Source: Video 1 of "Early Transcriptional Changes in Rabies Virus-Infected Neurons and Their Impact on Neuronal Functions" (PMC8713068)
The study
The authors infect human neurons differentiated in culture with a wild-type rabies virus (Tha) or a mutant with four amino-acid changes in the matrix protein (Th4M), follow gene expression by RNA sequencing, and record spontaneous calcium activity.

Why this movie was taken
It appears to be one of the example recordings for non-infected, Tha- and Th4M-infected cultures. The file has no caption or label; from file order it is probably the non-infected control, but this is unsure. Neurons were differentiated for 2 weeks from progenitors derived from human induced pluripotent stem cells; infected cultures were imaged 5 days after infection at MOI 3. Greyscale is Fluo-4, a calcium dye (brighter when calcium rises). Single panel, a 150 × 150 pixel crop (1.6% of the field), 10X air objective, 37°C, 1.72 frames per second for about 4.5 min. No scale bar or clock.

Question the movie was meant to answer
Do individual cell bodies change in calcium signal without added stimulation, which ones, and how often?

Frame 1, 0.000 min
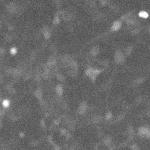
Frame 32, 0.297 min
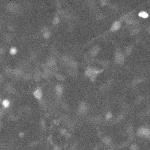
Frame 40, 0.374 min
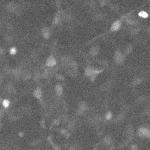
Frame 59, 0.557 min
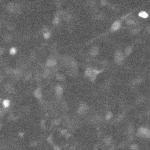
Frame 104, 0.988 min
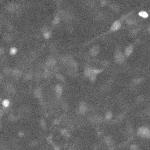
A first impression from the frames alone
A process raises calcium almost 3 s before the soma it leads to, and that soma makes its only large transient. Seen: the process brightens along much of its length near 0.32 min. The second soma stays level until about 0.345 min, then rises almost threefold in about 2 s, and it does not fire a comparable event again. Known: spike propagation and fast synaptic delay take milliseconds, so seconds of lead are too long for either. Inference: this could be slow local dendritic calcium (plateau potential, NMDA or mGluR drive, store-release wave) that finally brings the soma to threshold. It could also be another cell's axon firing repeatedly until the input summates. Either would be a visible input-to-output step in an immature neuron. Ownership of the process is unknown and this is one event.

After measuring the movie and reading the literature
Thin fibre lights seconds before neighbouring cell body
In one recording of uninfected human neurons, calcium rose in a thin fibre 2-3 seconds before it rose in the cell body the fibre points to, but this happened once, the fibre later lit again without that cell responding, and it cannot be told whether the fibre belongs to that cell.

What could not be tested comes first: nothing in this file shows which cell the process belongs to or whether it drives the soma. No cell is filled with dye, no drug is used, and the sequence occurs once.

The order itself is real. A thin process from the upper edge points at the tapered tip of a cell body (soma 2) in uninfected human neurons. It steps up between frames 33 and 35, half-risen at 34.0 and 34.4 in its two bright stretches. None of 264 displaced ribbons shows such a step in frames 35-37. Soma 2 is near baseline to frame 36-37, clear at 38, half-risen at 39.8. The lead is 1.7-2.3 s by first detection and 3.1 s by half-rise. Soma 2 has no second event.

Two measurements speak against the first reader's link. The process fires again at frames 229-240, a point the first reader did not report, and soma 2 changes by 0.25 grey level against 51: it follows 1 of 2 events. And five other process-soma comparisons, in three movies, are simultaneous within a frame, though some event-triggered intervals are wide.

Other measurements speak for it, or leave it open. The second event is about half as large, so it may have been too weak. The rows just above the soma (47-51) are weakly raised during the lead, 2.5 with sd 1.28, p 0.017, while the tip below (51-55) is not, 0.8 with sd 1.29. The process is also dim in its middle, so its visible end does not prove a gap.

I think another cell's process is likelier (60%) than soma 2's own dendrite (25%). Random timing gives one such lead with probability 0.026-0.039 before allowing for selection. Several neighbours also begin events between frames 20 and 47, so a shared drive is possible but untested.

Figure 5A shows this field as non-infected and arrows soma 2 as active. The paper measures somata only. The supplement's pictures could not be displayed. The nearest opened paper finds dendrite-before-soma differences of up to 1 s in evoked hippocampal neurons; neurite events not fully shared with the soma in developing neurons and conditional process-to-soma spread over seconds in astrocytes are also published. What is left as new is one longer, spontaneous lead in young human neurons, with ownership unknown.

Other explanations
1. Local dendritic calcium in soma 2's own dendrite, bringing it to threshold: about 25%. For: alignment, weak signal in rows 47-51 in event 1 (p 0.017), 2-3 s lead, a weaker second event that could be subthreshold. Against: tip not raised before the soma within noise; 1 of 2 events followed; no other pair shows this lag. It is a single case.
2. Another cell's axon driving soma 2 by summation: a sub-case of the best reading, about 12 of its 60 points. Nothing here separates it from coincidence or shared drive.
3. One electrical event filling a thin compartment faster than a soma: about 10%. For: known difference up to 1 s in cultured neurons (PMC9795003). Against: first detection already differs by 1.7-2.3 s, and event 2 is process-only.
4. Noise, compression, drift or focus: about 2%. Against: 0 of 264 ribbons match the pre-soma step and 0 of 264 match event 2; the same shape lights twice.
5. Process passing over the soma and beyond: about 3%. A line through and below the soma is weakly raised in event 1 (2.4% of 449 null lines as high), not in event 2. Undecided.

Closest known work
Nearest opened: PMC9795003, cultured hippocampal neurons; calcium rises first in dendrites, later in soma and nucleus, differing by up to 1 s. Same: process before soma. Differs: evoked, same cell known, shorter lag.
PMC3796547 (opened): developing chick ciliary neurons; spontaneous oscillations strongest at the growth cone, declining along the neurite, weak in the soma. Same: immature neurite active without its soma. Differs: no process-then-soma sequence; it cites granule-cell work where growth-cone signals reach the soma.
PMC4061854 (opened): slow spontaneous growth-cone calcium waves in hippocampal neurons, rise 3-40 s. Differs: rise here about 1 s.
PMC11089000 (opened): mouse astrocytes in vivo; spread from processes to soma over seconds, failing in some events. Same: lag and conditional success. Differs: cell type, many events, same cell.
Seen only as search openings: PMC6664352, PMC3931621. PMC3511611 is not in the open collection. What is left as new: one spontaneous 2-3 s lead in two-week human neurons, ownership unknown.

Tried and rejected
Noise, frame duplication and a global step: rejected. Travel along the process: not shown, difference CI includes 0 in event 1 (-0.2 to 1.0) and event 2 (-0.9 to 3.1). A clean dark gap between process and soma: withdrawn after a check, because rows 47-51 are weakly raised in the lead (p 0.017). Cell 1 as owner: unlikely, its rises at 204, 217, 270, 345, 424 and 433 have no clear process event. Small cell at (57,20): no rises above threshold. Left cell (46,35): rises after the process and not in event 2. Cells rising near both process events: the lower right cell has onsets at 38 and 239, but it fires 23 times, so this means little. First-onset pixel census missed visible cells and is not used. Two soma positions in a check were off target and corrected in a check.

